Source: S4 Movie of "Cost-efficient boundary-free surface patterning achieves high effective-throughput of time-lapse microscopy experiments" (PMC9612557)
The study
The authors coat glass-bottom dishes through a PDMS stencil to make round zones of high cell adhesion (laminin, about 250 µm across) surrounded by low-adhesion BSA, with no physical walls. They plate mouse embryonic stem cells at low density and test how the surface affects the following of single cells and their descendants over days, and whether it alters cell behaviour.

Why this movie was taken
It is the no-pattern comparison, with uniform laminin and no pattern or BSA. The cells are Brachyury-GFP E14 mouse embryonic stem cells carrying H2B-mCerulean, a CFP label of the nucleus whose brightness varies between cells. The single grey panel appears to be the CFP channel, so bright shapes report nuclei. One fixed stage position, 60x oil objective, one image every 15 min; the printed clock runs from 00:00 to 49:45 hr. No scale bar; the full camera field is about 222 µm wide, if uncropped here. The medium used for this movie (with or without differentiation treatment) is not stated.

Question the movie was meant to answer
On an unpatterned surface, how do the cells move and divide, and which cells are in the field of view over time?

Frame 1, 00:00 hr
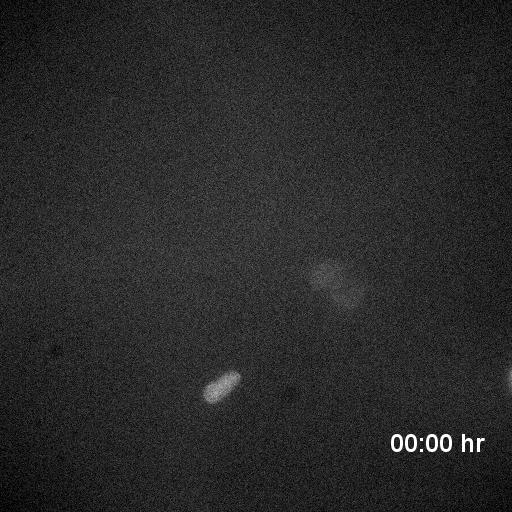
These are mouse embryonic stem cells sparsely attached to a continuous laminin coat. Cells like these grip laminin mainly through α6β1 and αV-class integrins [PMC4348401], which give traction for crawling. In tracked cultures they divide roughly every 11-20 h, depending on line and medium [PMC9417417], while daughters often stay together through E-cadherin. H2B-mCerulean sits in chromatin, so each bright body is a nucleus. It can report movement, mitosis and lineage, but not cell outlines or, in this channel, Brachyury. With no BSA border to discourage spreading outward, the test is whether a founder cell and its descendants stay within one field for two days.

At the start the surface is nearly empty. One well-labelled cell has a smooth, elongated nucleus, roughly 20 by 9 µm if the field is uncropped, with no condensed chromosome plate, so it is probably in interphase; the stretched shape suggests a spread, perhaps migrating cell. Nearby, two dim, blurred nuclei touch or overlap. They could be recent sisters or neighbours that met; low H2B-mCerulean expression, or rounded cells lying above focus, would explain their faintness. Another labelled nucleus is cut by the field edge, so cells already lie across this arbitrary boundary. Dark areas may still hold cells expressing too little label to see. One frame cannot show movement.

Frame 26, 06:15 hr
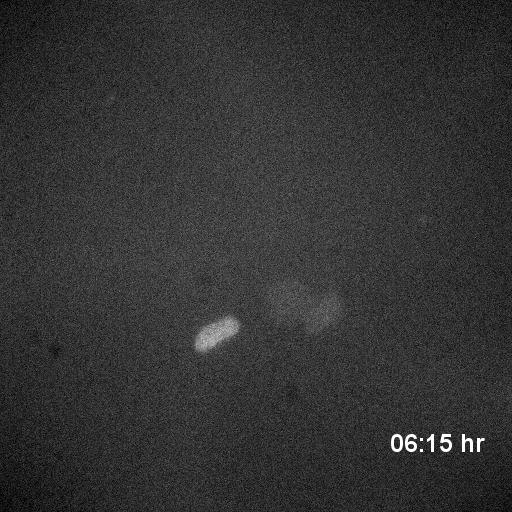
The mesenchymal-like crawling of single cells, rather than division, dominates these six hours. The well-labelled cell travels about 23 µm net (if uncropped), moving most steadily between 1 and 3 h. Its nucleus shortens and turns, then elongates again by about 4 h, so its starting shape was transient; changing actomyosin forces during crawling probably deform it. It stays single and smooth, with no condensed chromosomes in the frames examined, consistent with interphase.

The two faint cells move as a pair, first away from the bright cell and then back toward it, bringing the pair about 40 µm from it instead of nearly 70. Their nuclei separate slightly and close up again but never part, which favours cell-cell adhesion over chance overlap without proving sisterhood. The approach could be chance wandering or attraction.

The edge cell, probably the same one throughout, is out of view at 1 h, back at 2 h and absent at 3 h and in later views. Its disappearance is most simply explained by migration, since uniform laminin offers no barrier at the field boundary.

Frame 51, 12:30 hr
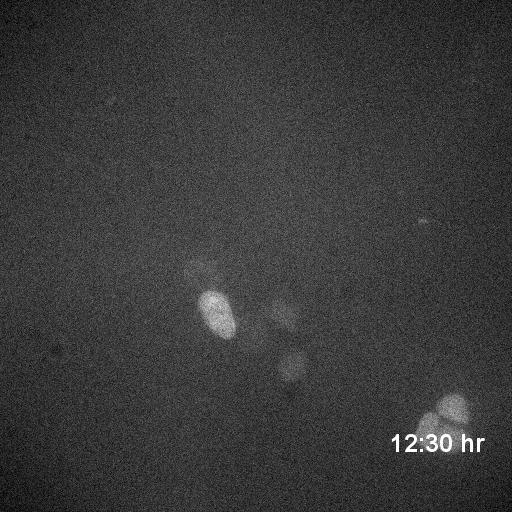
Both faint cells divide, about 75 min apart. They first part, from about 16 to 35 µm between nuclei by 10:30 (if uncropped), so the earlier idea of stable adhesion weakens. At 10:45 the H2B-mCerulean of the cell nearer the bright one shrinks to a faint band, probably a metaphase plate seen edge-on, and by 11:00 two very dim nuclei lie about 19 µm apart. The other cell condenses to a small spot at 12:00 and becomes two smaller nuclei by 12:30. Such near-synchrony suits sisters, and these daughters separate quickly.

The bright cell stays undivided, shifting about 9 µm net. Its nucleus rounds by 09:30, then lengthens along a new axis and has about twice its starting area by 12:30, from spreading, growth toward G2, or both.

Meanwhile outsiders immigrate and probably divide at the boundary. Two labelled nuclei cross it by 06:45 and are gone by 08:15. A bright, blurred body follows from 09:00 to 09:45, as expected of a cell rounding above focus, and by 10:00 three small nuclei are in view with a fourth in the corner. The three enlarge over the next hours, as newborn nuclei do, and pack together with flattened facing sides, probably through E-cadherin adhesion. They are therefore probably sisters and cousins, although the gap in view leaves this unproven.

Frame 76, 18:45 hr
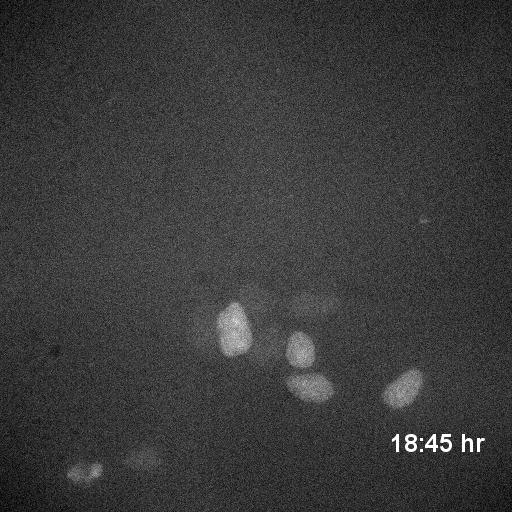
The trio's cohesion proves temporary, as it switches from packing to dispersal and invades the faint family's territory. Its nuclei stay pressed together until about 15:00, form a flattened row by 15:30, then round up and part by about 17:00. The leading cell travels about 60 µm from 14:30 (if uncropped) and its nearest companion follows, while the third falls about 40 µm behind. Any E-cadherin contacts were therefore probably weak enough for integrin-driven traction to overcome; chemotaxis need not be invoked. The three nuclei have enlarged to about 155-175 µm² each, consistent with growth after a recent birth.

Four very dim nuclei still surround the bright cell, supporting the earlier two divisions, and these kin stay local. The bright cell has not divided in 18:45 h, toward the long end of cycles tracked in other mouse embryonic stem cells [PMC9417417]. Its nucleus now covers more than twice its starting area, which points to slow progress toward division rather than arrest, with spreading as a possible contributor.

Two newcomers appear between 18:30 and 18:45, probably by migration or settling. One has patchy, two-lobed chromatin, which could mean late mitosis or apoptosis. Unrelated cells can now easily be mistaken for descendants.

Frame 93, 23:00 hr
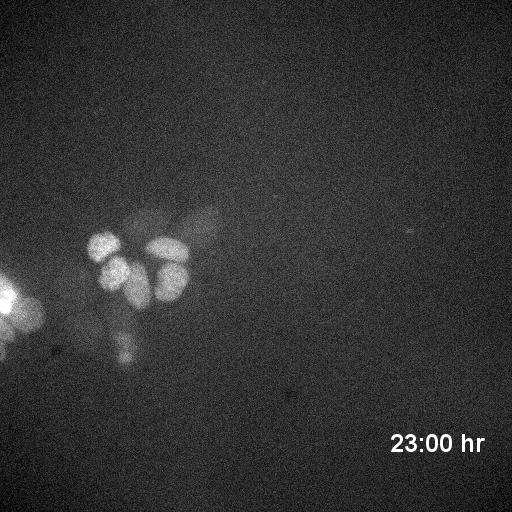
The bright founder cell finally enters mitosis, so its long wait was a slow cycle or lag after plating, not permanent arrest. Its nucleus becomes compact and bright by 20:15, forms a metaphase-like plate at 21:00, and is two chromatin masses about 12 µm apart (if uncropped) by 21:30. Compaction concentrates H2B-mCerulean; the daughters then dim and enlarge as chromatin decondenses, and stay adjacent.

Meanwhile the trio reverses its dispersal and packs tightly by 21:00, then moves to the new daughters, ending about 90 µm from where it was. Faint cells travel with this mixed group, although their individual identities are no longer secure. Reversible E-cadherin adhesion combined with continued traction probably explains this; attraction is possible.

The patchy newcomer, if tracked correctly, now looks more apoptotic than mitotic, because its small, uneven bodies do not expand into nuclei. Another labelled cluster enters across the field edge after 21:30, bringing further unrelated or unknown lineages beside the founder's daughters.

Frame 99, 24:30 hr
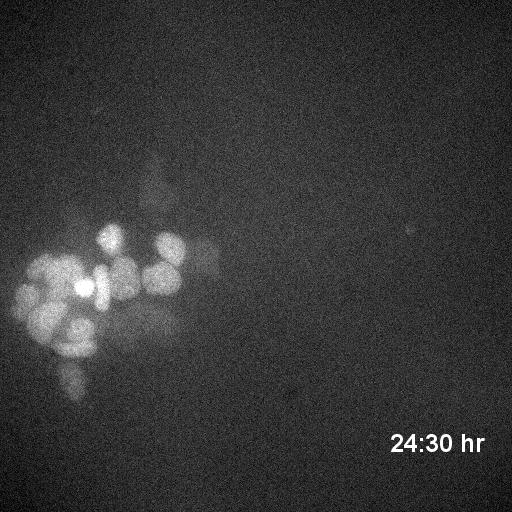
A migrating group of at least eight labelled cells now reaches the founder's family, turning an open field into a mixed colony within 90 minutes. The cluster, barely inside the field edge at 23:00, advances roughly 30 µm (if uncropped) as a body, its nuclei constantly rearranging. Cadherin adhesion probably holds the group while integrin traction on laminin drives it.

The founder's daughters part and then start to close up again. One remains in place, while its sister keeps its place beside the trio, stretches to over 20 µm by 24:00, and meets the cluster by 24:30; their spacing grows from about 13 to 32 µm by 24:15, then falls to about 22 µm. The trio forms a bent chain with flattened facing sides; one nucleus indents at 23:15 and quickly recovers, consistent with passing squeezing.

A compact, intensely labelled body persists in the newcomers without visibly dividing, suggesting pyknosis or prolonged mitosis. A bright narrow nucleus beside it, until 24:00, could be a metaphase plate or simply squeezed. The patchy cell's spots blur among dim nuclei, leaving apoptosis unconfirmed.

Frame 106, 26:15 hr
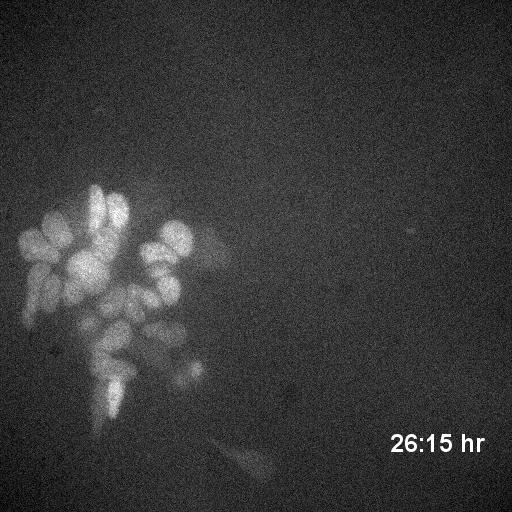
The mixed colony now loosens while its cells keep dividing. Its labelled extent grows from about 77 to 110 µm (if uncropped) and gaps open between small groups; the higher nuclear count partly reflects this unpacking, so it does not measure proliferation.

A trio cell, followed to 25:00, divides. Its chromatin is a bright metaphase-like plate at 25:15, looks round at 25:30, perhaps because the plate has tilted, and is two masses about 16 µm apart at 25:45 that then swell into neighbouring nuclei. This comes about 15 h after the trio's small nuclei first appeared, a plausible full cycle. The founder's daughters meet again by 25:00 and then stand side by side at the colony's tip, so separated sisters can rejoin. Deeper in, a nucleus becomes bright and ragged at 26:00, suggesting prometaphase, but no clear daughters follow, so death remains possible. The intense body is last distinct at 24:45, pressed against a founder's daughter, and its fate is unresolved.

Traction outweighs cohesion at the margin: one peripheral nucleus stretches outward, and a faint cell probably escapes about 40 µm between 25:00 and 25:30. By 26:15 its signal tapers back toward the colony, consistent with a crawling cell's trailing rear. Laminin thus lets the colony shed cells even as it grows.

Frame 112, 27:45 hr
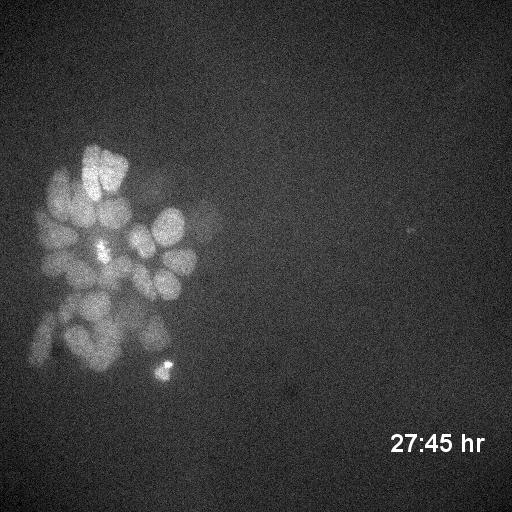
The mixed colony pulls its stragglers back in and moves as a body, so cohesion regains ground after the earlier loosening. By 27:15 its labelled length has shrunk from about 110 to 87 µm (if uncropped), then it spreads again slightly. Its trailing bright nucleus rounds and rejoins the main mass by 27:00, as expected if rear adhesions release and cadherin-linked actomyosin retracts the cell. Rim nuclei lie mostly radially, especially at 27:30, suggesting outward traction on laminin; one stretches strongly outward at 26:30 and recoils within 15 min. The faint escapee instead probably leaves the field after 26:30.

A large central nucleus persists until 27:30, then a ragged bright plate about 10 µm long replaces it, most likely metaphase after a late-G2 wait; daughters are not yet visible. At the margin an intense, unequal two-part chromatin body appears at 27:45. Apoptotic fragmentation fits best, possibly the patchy cell returning to focus, but mitosis remains possible.

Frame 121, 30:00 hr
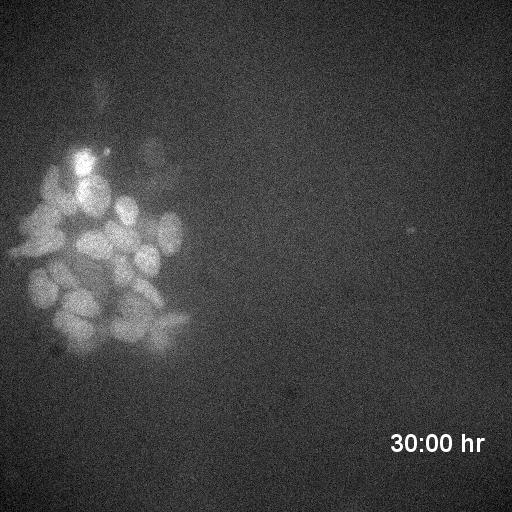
The colony now holds its ground by balancing outward traction against cell-cell cohesion, while division continues inside it. Its labelled length stays near 90-100 µm (if uncropped), but rim nuclei are pulled out: a faint one reaches about 30 µm by 29:30 and has partly recoiled by 30:00, when another tapers from the opposite flank. Faint cells roam just outside without clearly leaving.

The central metaphase-like plate is gone by 28:00; two slightly brighter adjacent nuclei at 28:30 could be its daughters. On the open flank, the large round nucleus persists to 29:00, then a ragged plate replaces it at 29:15 and remains at 29:30. By 30:00 the plate has gone and small ovals lie nearby, so division is likely, but crowding hides which are sisters.

The two bright nuclei at the colony's tip narrow and overlap, probably by squeezing or stacking. A thin bright rod beside them gives way to a small speck, possibly an apoptotic fragment. The earlier two-part body vanishes by 28:00, unresolved.

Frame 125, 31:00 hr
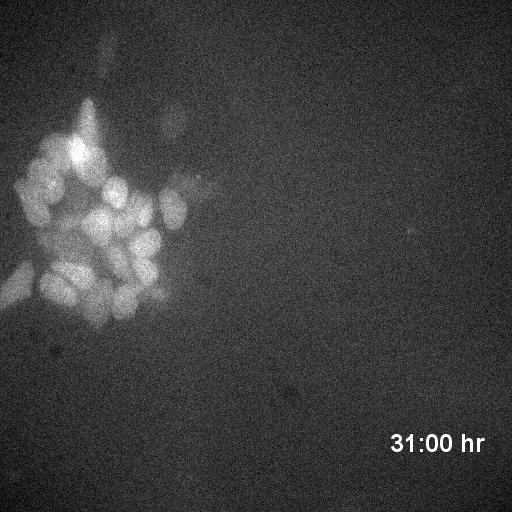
The colony stops holding its ground and creeps about 10 µm (if uncropped) toward the faint cells, while cohesion keeps most neighbours together. The field itself is steady, since a substrate speck stays put, so this is cell movement, and cells move at different rates: two faint outliers travel about 16-17 µm away, and at least one probably migrates individually on laminin.

Traction keeps reshaping the rim. One tapered nucleus recoils within 15 min, and another shortens only in the last 15. On the opposite flank, a nucleus that appears to leave the rim by 30:30 is cut by the field edge at 31:00, so it is probably escaping, although an incoming cell could look similar.

At the tip, a nucleus seems to slide from beneath the intense cell and stretch outward, supporting stacking. The intense signal changes from a round body plus a crescent at 30:15 to one irregular mass at 30:30; overlap and squeezing fit best, with apoptosis possible. No convincing division appears, and the paired lower-rim nuclei stay pressed together.

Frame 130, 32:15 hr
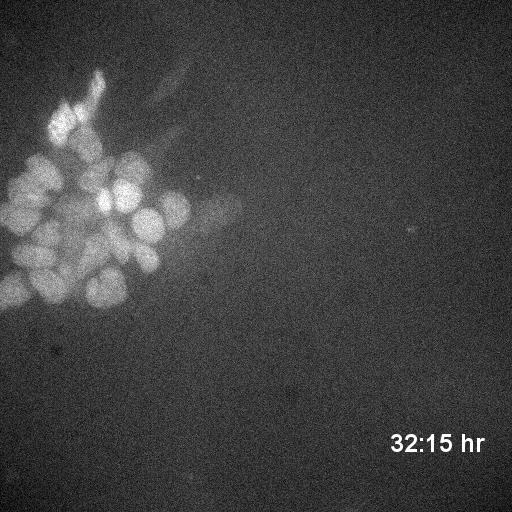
The colony is being drawn out in opposing directions: its tip protrudes and one flank slides to the field edge, while the opposite rim nucleus holds almost still. That uneven motion points to separate traction on laminin rather than stage shift. The tip advances about 12 µm (if uncropped), its leading nucleus thinning to a waisted rod by 32:15, as expected if actomyosin pulls it between neighbours. A gap opens behind the tip at 31:45 and is largely refilled by 32:15, so adhesion probably re-forms.

The intense tip mass resolves into two smooth, elongated nuclei at 31:30, then compacts and clumps again; this favours overlap and squeezing over apoptosis. Contrary to my last note, the cell at the field edge did not escape; it stays and is rounder, closer to its neighbours, by 32:15.

Near the opposite rim, one nucleus rounds and enlarges to about 15 µm, perhaps in late G2, but no chromosome plate or division appears. The faint outliers elongate in parallel, consistent with crawling.

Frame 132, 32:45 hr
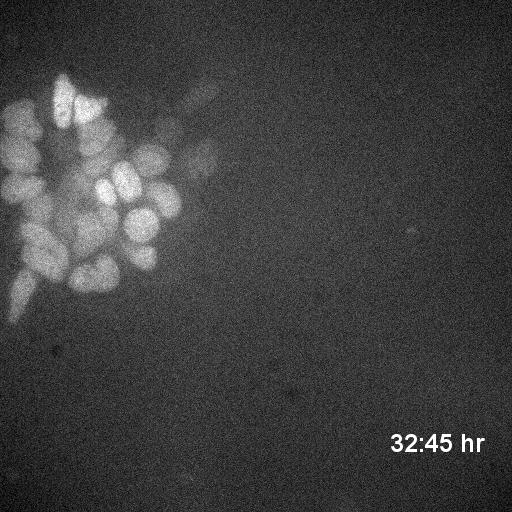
The colony rearranges by neighbours sliding past one another, while traction shifts from the tip to another rim cell. The waisted tip nucleus thins further at 32:30, then shortens into a compact wedge by 32:45. Probably its cell's grip on laminin released and actomyosin recoiled. Beside it, the intense mass becomes a smooth nucleus about 23 by 9 µm (if uncropped), further favouring squeezing over apoptosis.

Several flank nuclei probably stream about 15 µm toward the tip and line up along the field edge, while a round nucleus on the opposite rim moves under 3 µm, so this is not stage shift. The cell once cut by the field edge comes back fully into view and stretches outward, probably pulling away while still attached to its neighbours.

That large round nucleus remains smooth at about 15 µm, so late G2 is possible, but no mitosis appears. One faint outlier, if tracked correctly, travels about 24 µm, mostly in the first 15 min, consistent with loosely held, individual migration.

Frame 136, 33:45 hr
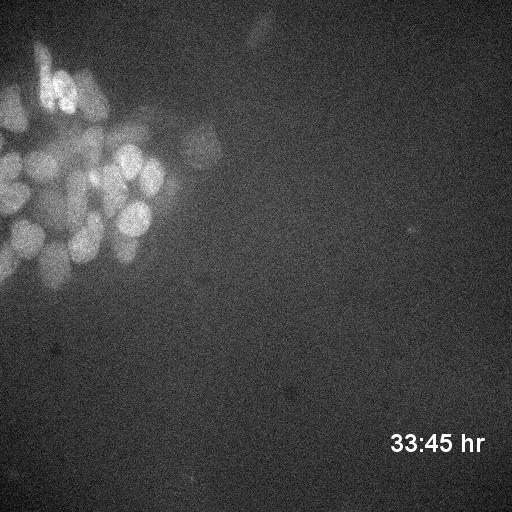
The colony slides toward the nearby field edge while its tip breaks into a semi-detached group. Several flank nuclei become cut by the boundary, yet the large round nucleus moves only about 4 µm (if uncropped), so cells are moving at different rates on laminin. The stretched rim cell I thought was pulling away instead recoils by 33:00, then shifts largely out of view.

At the tip, the wedge nucleus draws out a thin tail at 33:00 that shortens by 33:15. The two intense nuclei then overlap, and by 33:45 one, perhaps its neighbour, is a rod over 30 µm long. Such rapid, reversible stretching suggests a soft nucleus deformed by actomyosin and squeezing. A dimmer cell joins them, leaving a gap behind that only faint nuclei occupy.

One faint outlier crawls about 40 µm outward while another barely moves, so migration is individual. A small bright central nucleus dwindles to a speck, probably slipping beneath neighbours, though pyknosis is possible. The round nucleus remains smooth, and no mitosis appears.

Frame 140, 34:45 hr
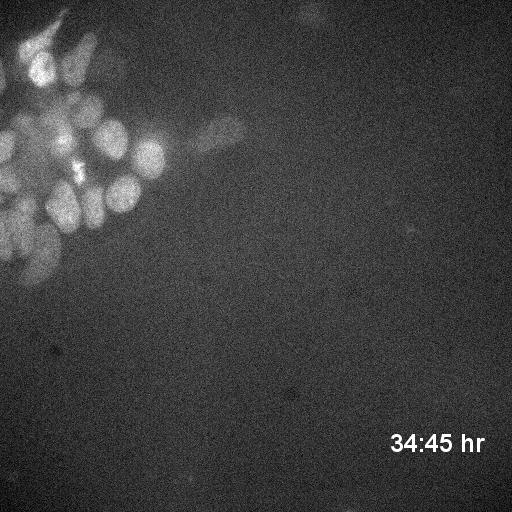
At least one cell in the colony enters mitosis as the colony loosens and keeps sliding out of view. By 34:45 H2B-mCerulean is concentrated in a ragged plate about 12 µm long (if uncropped), most likely late prometaphase or metaphase; the dark space around it fits a rounded mitotic cell. It probably replaces a smooth nucleus in the tight group seen at 34:30. The small speck I noted earlier instead grows into a compact bright body by 34:30, and a blurred bright spot remains beside the plate, so it could be a dying cell or another condensing nucleus. The large round nucleus stays smooth while shifting about 12 µm, so that rim is no longer anchored.

The tip group advances about 15 µm; one nucleus swings round and draws out a thin tail, showing strong traction or squeezing. The nearer faint outlier approaches the rim, then from 34:15 elongates and crawls about 17 µm away, while the other skirts the field edge.

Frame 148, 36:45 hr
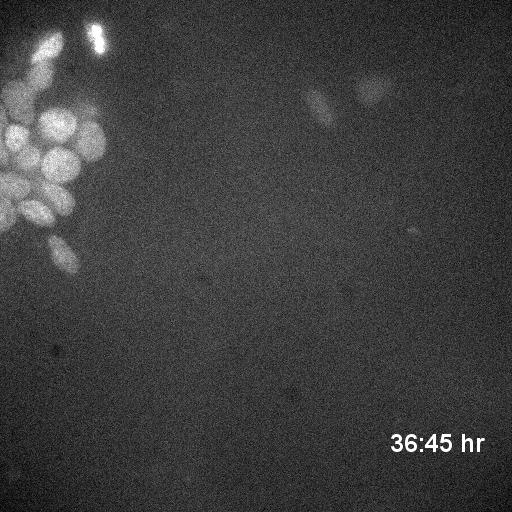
Division now spreads from the colony to the free cells, while most of the colony keeps moving out of view. The nearer faint outlier gives a cleanly traceable mitosis: its chromatin turns ragged by 35:00, contracts into a blurred spot at 35:15-35:30, as expected of a cell rounding above focus, and becomes two masses about 18 µm apart (if uncropped) at 35:45. The daughters' nuclei then expand and crawl off on the open laminin, staying within about 40 µm of each other. The other outlier is last seen at 35:15, and a third faint cell crawls from the tip to the boundary and is gone after 35:30, so migration alone removes two cells.

At the tip, probably one of the intense pair forms a bright, metaphase-like plate by 36:00. It has not separated by 36:45, so a slow mitosis or pyknosis is possible. The earlier central plate is gone by 35:00, its daughters uncertain. On the lower flank, a nucleus with mottled, prophase-like chromatin at 35:15, a bright condensed body at 35:30 and two small bright nuclei at 35:45 suggest another division.

The rim retreats about 25 µm, its large nuclei undivided. Beside them, bright granules at 36:30 suggest an apoptotic cell drifting through focus.

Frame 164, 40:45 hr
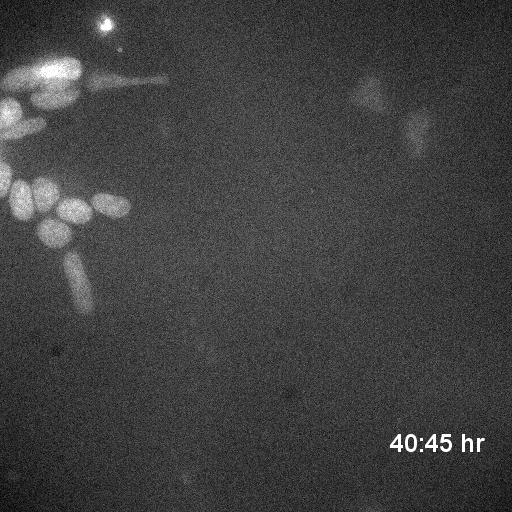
The colony loses cells from view but renews itself through a burst of division at its rim. The large round nuclei, so long suspected of late G2, are still smooth at 37:30. At 37:45 the lower one has become ragged, prometaphase-like chromatin and its upper neighbour a narrow, plate-like mass. Two compact H2B-mCerulean masses lie about 17 µm apart at 38:00, and a crowd of small nuclei, at least two adjoining pairs, is present by 38:30 and later unpacks. At least two of the large cells therefore very probably divided within about 45 min, and the outer one may have too; crowding hides which nuclei are sisters.

The metaphase-like plate at the tip now looks doomed. By 37:00 it is a compact, lobed body with a detached speck, and it stays nearly in place for over three hours without forming daughters, suggesting death during or after failed mitosis.

Elongated cells stream back across the boundary after 38:45, one drawing its nucleus out to about 35 µm. A lower rim nucleus repeatedly stretches and recoils, consistent with cycles of traction and release. The free sisters wander together, repeatedly closing and parting.

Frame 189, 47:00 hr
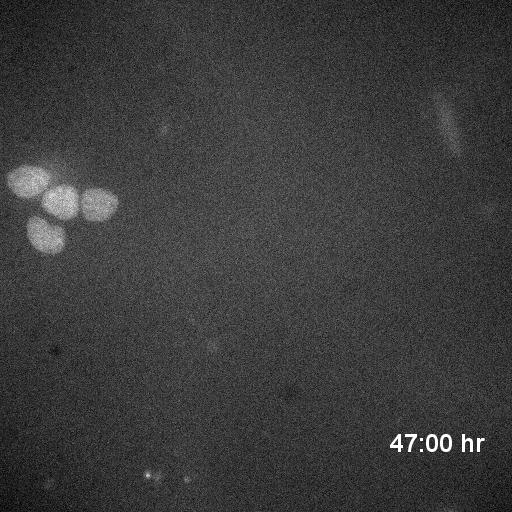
The colony's remnant in view settles into a compact, stationary foursome while more mobile neighbours crawl out of the field. The upper group slips away after 46:00, and the lower stretched cell crosses the edge by 43:15, showing again only briefly at 44:15-44:30. The four remaining nuclei trace back to the small ones seen after the rim divisions. They shift modestly, grow from about 150 to 170-220 µm² (if uncropped) and stay close, consistent with cohesion and interphase growth. None divides.

The bright upper cell breaks away, its nucleus stretched to nearly 40 µm at 41:45, then shortened and touching the long-lived compact body at 42:45. That body, almost fixed for more than five hours, now shifts about 9 µm with the cell by 43:00, and both cross the boundary by 43:45. The cell probably drags or has engulfed the dying body; no membrane marker separates these.

The free sisters close up at 43:15 and 44:15, then drift about 43 µm apart by 46:00. One reaches the field edge at 46:15 and is gone by 46:30; the single faint nucleus left is most likely the other. With no adhesion boundary, even this clean lineage loses a member to migration.

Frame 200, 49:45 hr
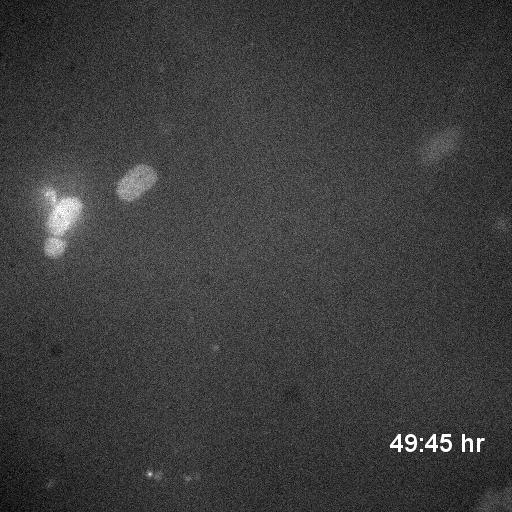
The quiet foursome breaks up within the last hour, as one cell divides and another moves away, so its stability was only interphase cohesion. Four smooth nuclei stay together until 48:45. At 49:00 the lower one has become a ragged, metaphase-like band of condensed H2B-mCerulean, and at 49:15 two blurred masses lie about 18 µm apart (if uncropped) beneath the central nucleus, as expected of anaphase or telophase in a cell rounded above focus. One sharpens by 49:30 and is a small round nucleus at 49:45, probably a daughter. This comes about 11 h after the rim divisions that probably produced the foursome, a plausible full cycle.

The upper nucleus is still smooth at 49:30 but gone by 49:45, leaving a bright, lobed body and haze beside the now brighter central nucleus. A second mitosis, stacking or apoptosis could explain this; the movie ends before any outcome shows. The outer nucleus elongates, and its spacing from the central one grows from about 17 to 34 µm, probably by crawling.

The faint free cell wanders locally, while another faint nucleus enters from 47:00-47:15 and ends at the field corner. It is unlikely to be the missing sister, which left across the opposite edge less than an hour earlier.

